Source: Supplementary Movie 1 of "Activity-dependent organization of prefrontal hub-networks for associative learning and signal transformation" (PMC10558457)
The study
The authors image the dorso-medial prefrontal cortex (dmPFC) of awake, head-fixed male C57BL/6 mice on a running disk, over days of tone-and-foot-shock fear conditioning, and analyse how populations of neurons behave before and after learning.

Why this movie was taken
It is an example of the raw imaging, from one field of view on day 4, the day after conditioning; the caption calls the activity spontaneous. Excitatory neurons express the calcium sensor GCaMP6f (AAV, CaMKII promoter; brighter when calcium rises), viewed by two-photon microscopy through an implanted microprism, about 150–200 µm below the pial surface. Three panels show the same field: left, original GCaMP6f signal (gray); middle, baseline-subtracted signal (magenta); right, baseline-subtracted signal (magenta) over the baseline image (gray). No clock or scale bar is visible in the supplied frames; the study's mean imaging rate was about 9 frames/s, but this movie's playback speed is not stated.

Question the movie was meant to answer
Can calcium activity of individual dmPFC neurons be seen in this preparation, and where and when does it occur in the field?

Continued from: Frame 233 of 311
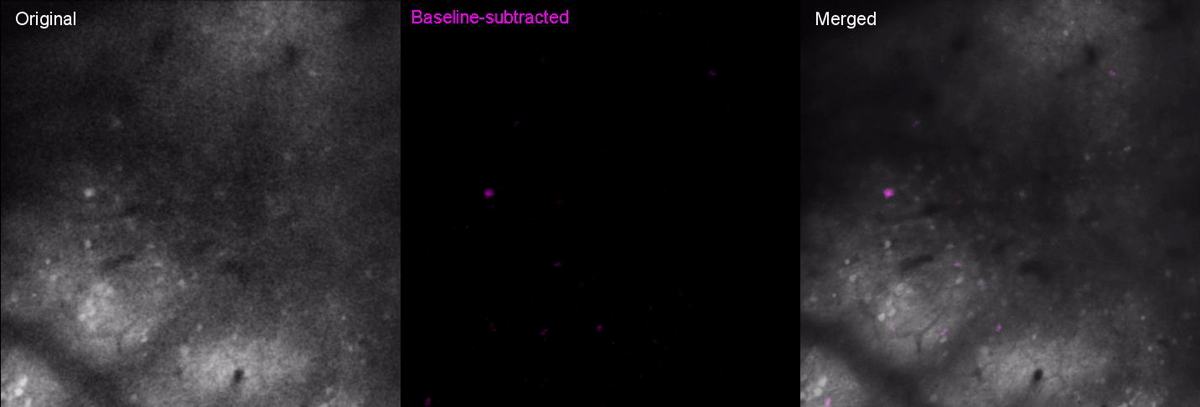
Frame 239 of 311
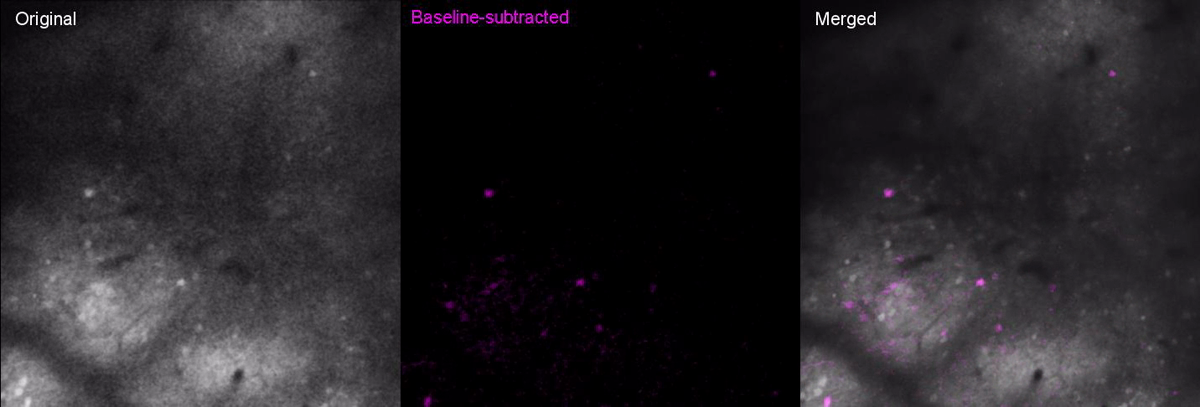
The network shifts from sparse single-cell firing to a broader rise that is strongest in the bright tissue, as dendrites and axons there probably load calcium together. Diffuse GCaMP6f signal stays low to about frame 235, appears weakly by frames 236–237 and then strengthens quickly to frame 239, with a few compact flank spots within it. A pyramidal neuron at the tissue's margin, visible at rest, climbs over the same frames, so its burst could share a synaptic drive with the neuropil; one coincidence cannot establish that.

The baseline-subtracted view shows haze almost only in the bright tissue. The original signal shows more: between frames 233 and 239 it rises by about 9% there, but also by about 3–4% in the far upper patch, the dim tissue and the lower-edge patch. A weak input could therefore reach the whole field, with denser labelling or stronger drive making the bright tissue stand out. The large vessel brightens too, so light from above or below the plane, or a slight tissue movement, probably contributes. One neuron on the far upper patch's flank brightens by about frame 235 and stays active, the neuron across the large vessel strengthens, and the upper-margin neuron stays bright and weakens slightly, so separate bursts continue alongside the shared rise.

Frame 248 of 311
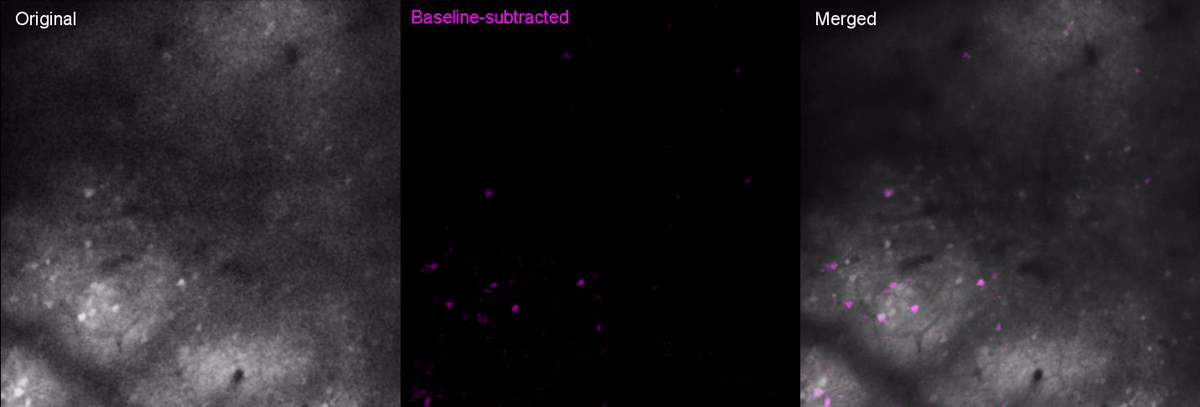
The shared rise resolves into separate somatic bursts: diffuse GCaMP6f signal in the bright tissue peaks near frame 241, is about half gone by frame 245 and mostly gone by frame 248, while pyramidal neurons within it stay active. Two cells below the vessel-like gap and one on the flank stand out by frames 241–243. The deeper of the pair remains strong to frame 248 as the other two fade. A resting-bright soma joins only by frame 245, and an elongated flank signal, perhaps a soma with a dendrite, appears by frame 247.

The first three somata rise within about two frames of the haze, too close to order because neighbouring frames are averaged together. They fit a brief synaptic drive that loads dendrites and axons and makes some cells spike at once. The resting-bright soma and the flank cell start while the haze is falling, perhaps through recurrent excitation or unrelated input, and focus shift alone is unlikely to produce such late, single-cell onsets.

The upper-margin neuron weakens gradually and the far-upper flank cell clears sooner, so their timing remains separate from the episode.

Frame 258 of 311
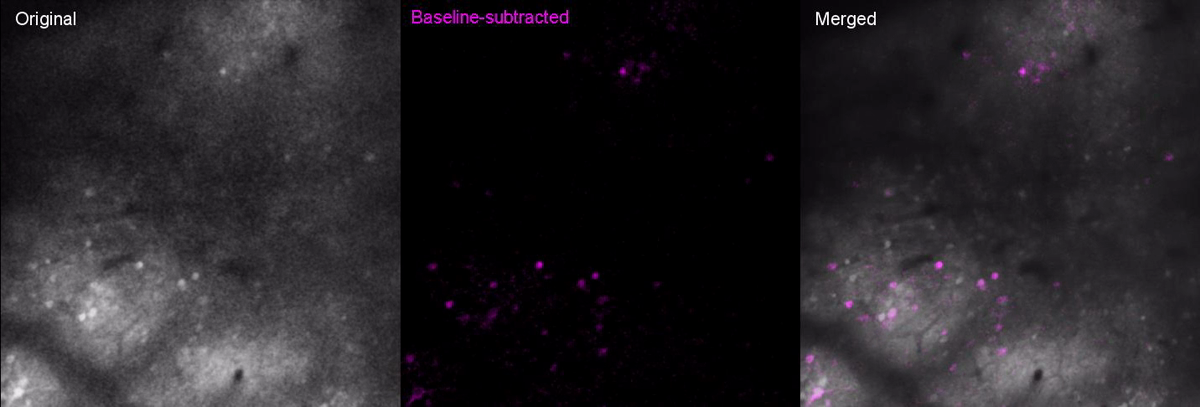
Single neurons fire first, and then a second weak rise spreads over the field. Beyond the large dark vessel, several thin branches light up by frame 250, converging on one soma, and stay strong to about frame 253. This is probably calcium filling the dendrites of a single pyramidal neuron. The branches fade by frame 258 while the soma stays bright, as expected if thin processes, with more membrane for their volume, clear calcium sooner.

From about frame 255 diffuse signal climbs almost together in the far upper patch, bright tissue, dim tissue and lower-edge patch. It is strongest in the far upper patch, about 7% above frame 253, where a bright soma amid smaller spots and haze stands out by frame 258. A shared input could reach all these regions, though their near-simultaneous rise means a focus shift could also contribute.

Single cells keep separate timing. A neuron beside the vessel-like gap emerges by frame 250, is strong by frame 253 and stays so, suggesting continued spiking, while the upper-margin neuron gradually nears baseline. The bright tissue's margin cell dips and partly recovers as a neighbour just beyond it strengthens by frame 258. This outer neighbour was silent during the exchange near frame 129, so a different pair is involved here.

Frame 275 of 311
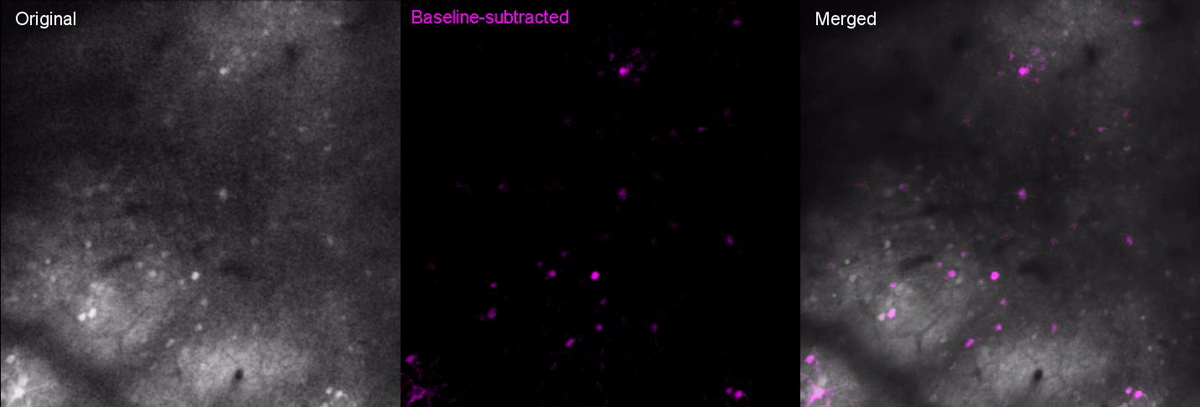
The drive shared across the field wanes, leaving individual pyramidal neurons to carry the activity. Haze in the bright tissue strengthens to about frame 261 and declines slowly, to about half by frame 275, as the elongated signal over resting-bright cells contracts to a compact spot. Beyond the large vessel, the branched neuron loses its dendritic signal by about frame 264 while its soma keeps roughly half its brightness; soma and branches then refill together by frame 275. A fresh run of spikes probably carries calcium back into the dendrites, and the contrast in decay supports faster clearance there.

The outer margin neuron climbs quickly by frame 261 and stays the strongest compact signal in the bright tissue to frame 275, suggesting repeated spiking. Its outline is a ring with a darker centre, as expected of a soma whose nucleus holds little sensor. The cell next to it, active since the earlier rise, returns to near baseline by about frame 272. The vessel-side neuron likewise fades as an adjacent cell rises from frame 267. Between the bright tissue and lower-edge patch, one cell peaks near frames 267–269 before another strengthens.

Beyond the lower-edge patch, one soma fires by frame 267 and a close partner joins by frame 272. The far-upper soma remains active throughout, and a dim-tissue cell switches on by frame 275. These staggered onsets fit separate bursts better than a focus shift.

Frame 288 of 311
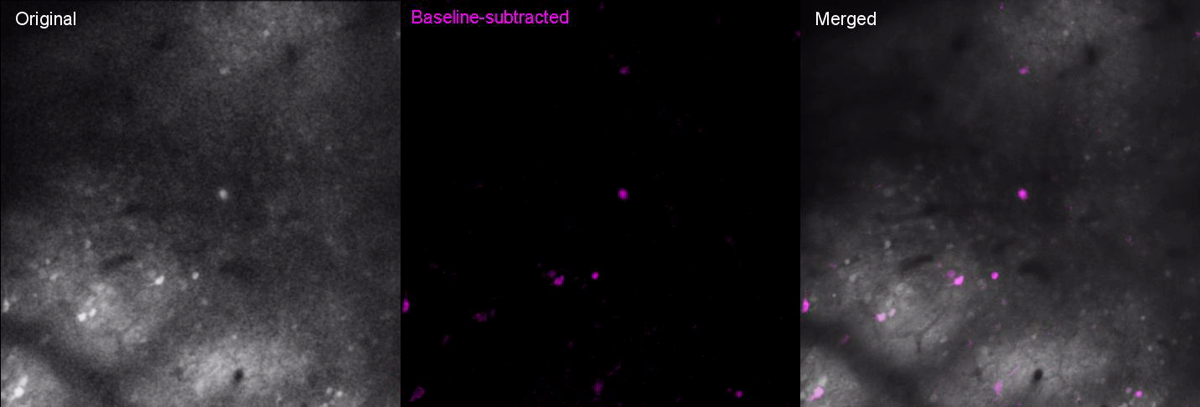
Activity thins again as lingering bursts clear, and a few pyramidal neurons start new ones. The dim-tissue cell that switched on by frame 275 climbs quickly by frame 279 and stays strong to frame 288, probably through continued spiking. The far-upper soma loses the small spots around it by about frame 281 and fades itself by frame 284. The branched signal beyond the large vessel contracts to its soma too, which again fits dendrites clearing first.

At the bright tissue's margin, a soma beside an already active, rounder one lights up by frame 281 and strengthens to about frame 286 with a thin process attached. This is probably a proximal dendrite filled with calcium, perhaps by back-propagating spikes; its position and elongated form match the margin cell that led near frame 103. The outer margin neuron and the rounder soma were both already declining before it rose, so their fading does not show that one cell suppresses another.

A far-flank cell joins by frames 286–288, and a small, diffuse signal appears in the lower-edge patch at frame 288. Little haze accompanies these onsets, so field-wide drive is unnecessary.

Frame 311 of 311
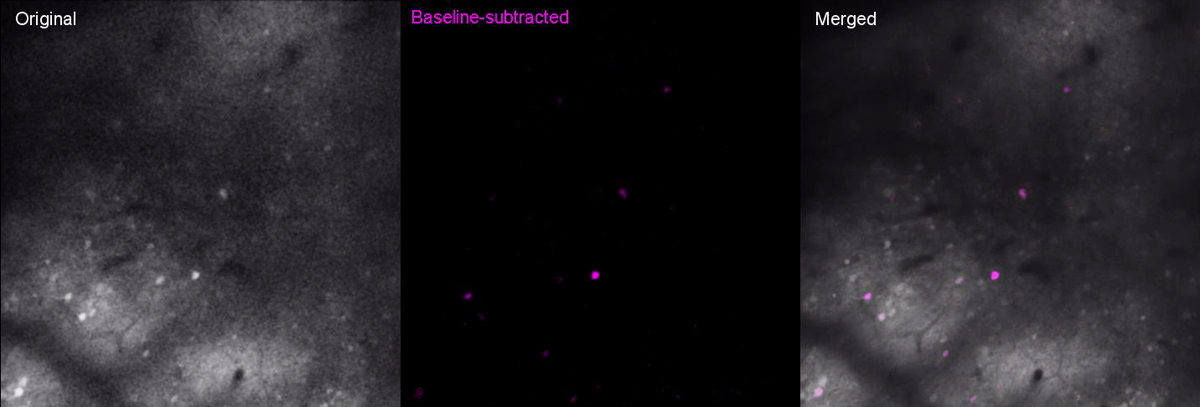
Single pyramidal neurons keep starting bursts to the end of the recording. A flank neuron in the bright tissue, silent at frame 290 and faint at frame 292, bursts by frame 296 with a thin process filled along its length. It lies at the site of the edge soma that fired around frames 46–57, so this neuron probably fires repeatedly. The process stays visible to about frame 303 and is nearly lost by frame 311, when the soma still holds about half its peak. Calcium therefore probably invades a proximal dendrite with the spikes and clears sooner there, as its larger surface-to-volume ratio would favour.

At the margin, the elongated cell declines from about frame 286 and the outer neuron fades to about a third of its earlier peak by frame 300. The outer neuron then surges again by frame 307 to become the strongest signal, so a fresh burst rides on its incomplete decay. The two decline together before one recovers, which gives no clear sign of inhibition. The dim-tissue neuron dims slowly, while the far-flank and lower-edge-patch signals fade; a new far-upper cell appears at frame 311.

Across the movie, individual neurons are resolved, active at scattered sites and staggered times, with occasional episodes shared over the field. This single session cannot show what learning changed.

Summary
Excitatory dmPFC neurons receive local and long-range input. When they spike, calcium enters and brightens GCaMP6f, then is cleared, so each signal is a delayed, prolonged trace of firing. Early on (frames 1–47), staggered bursts in the bright tissue and far upper patch overlapped with strong diffuse, probably neuropil signal. That haze collapsed by about frame 53, returned in weaker pulses near frames 57 and 67, and was largely gone by frame 77. From about frame 80 to 235 mostly scattered single cells carried the activity: some fired briefly, others stayed active for tens of frames. Shared rises followed around frame 241, strongest in the bright tissue, and around frames 258–262, strongest in the far upper patch. The second ebbed slowly to about frame 280, and single-cell bursts again dominated to frame 311.

Neighbouring frames appear averaged over about five frames, so fast onsets and the order of events a frame or two apart cannot be read. Real time is unknown.

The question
The movie answers this partly, with a clear yes on visibility. Compact signals, probably single somata, rise and fall at fixed sites without sideways drift, and are often visible in the original signal too (frames 47, 116, 239, 311). Some show a ring with a dark centre or an attached process, as expected of neurons. Activity is concentrated in the bright tissue and its margin, but also occurs in the far upper patch, dim tissue and around the lower-edge patch. Timing of single cells is mostly staggered. The diffuse signal behaves differently: in the original panel it rises and falls nearly together across the whole field, although the baseline-subtracted panel makes it look regional. Order is clear within the averaging, but duration in seconds and spike counts are not. Uneven labelling, shadowing and focus limit claims about silent areas, and one session says nothing about learning.

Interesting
1. Sites are often reused. About 22 of roughly 130 detected sites were active in two or more bouts at least 40 frames apart, including the dim-tissue cell (frames 58–114 and 274–311), the elongated margin cell (near frames 46, 104 and 286) and a flank cell (frames 46–57 and 292–311). They may receive recurring drive. I am fairly confident of the sites, less so of the cause. Longer recordings with spike inference, or targeted electrical recording, could test it.

2. The haze is coherent across the field while somata are not. In mouse visual cortex, too, neuropil signals are far more correlated than those of cells (PMC5519560), which would fit inputs shared by many neurons. The haze also brightens the large vessel, so part of it comes from outside the focal plane; fixed structures keep nearly the same contrast, which makes a focus shift less likely as the main cause. Confidence is moderate. A calcium-independent reference label, with running and pupil records, would separate activity from movement.

3. Dendrites and somata of the same neuron separate in time. In a neuron beyond the large vessel (frames 248–284) and in a flank neuron (frames 292–311), thin processes lost their signal while the soma stayed bright, consistent with faster clearance in thin processes. Confidence is moderate, because subtracting a baseline hides weak dendritic signal first. Faster imaging of both compartments would test it. The exchanges among margin cells, by contrast, involve at least four different neurons, and one pair is active together, so they are poor evidence for inhibition.

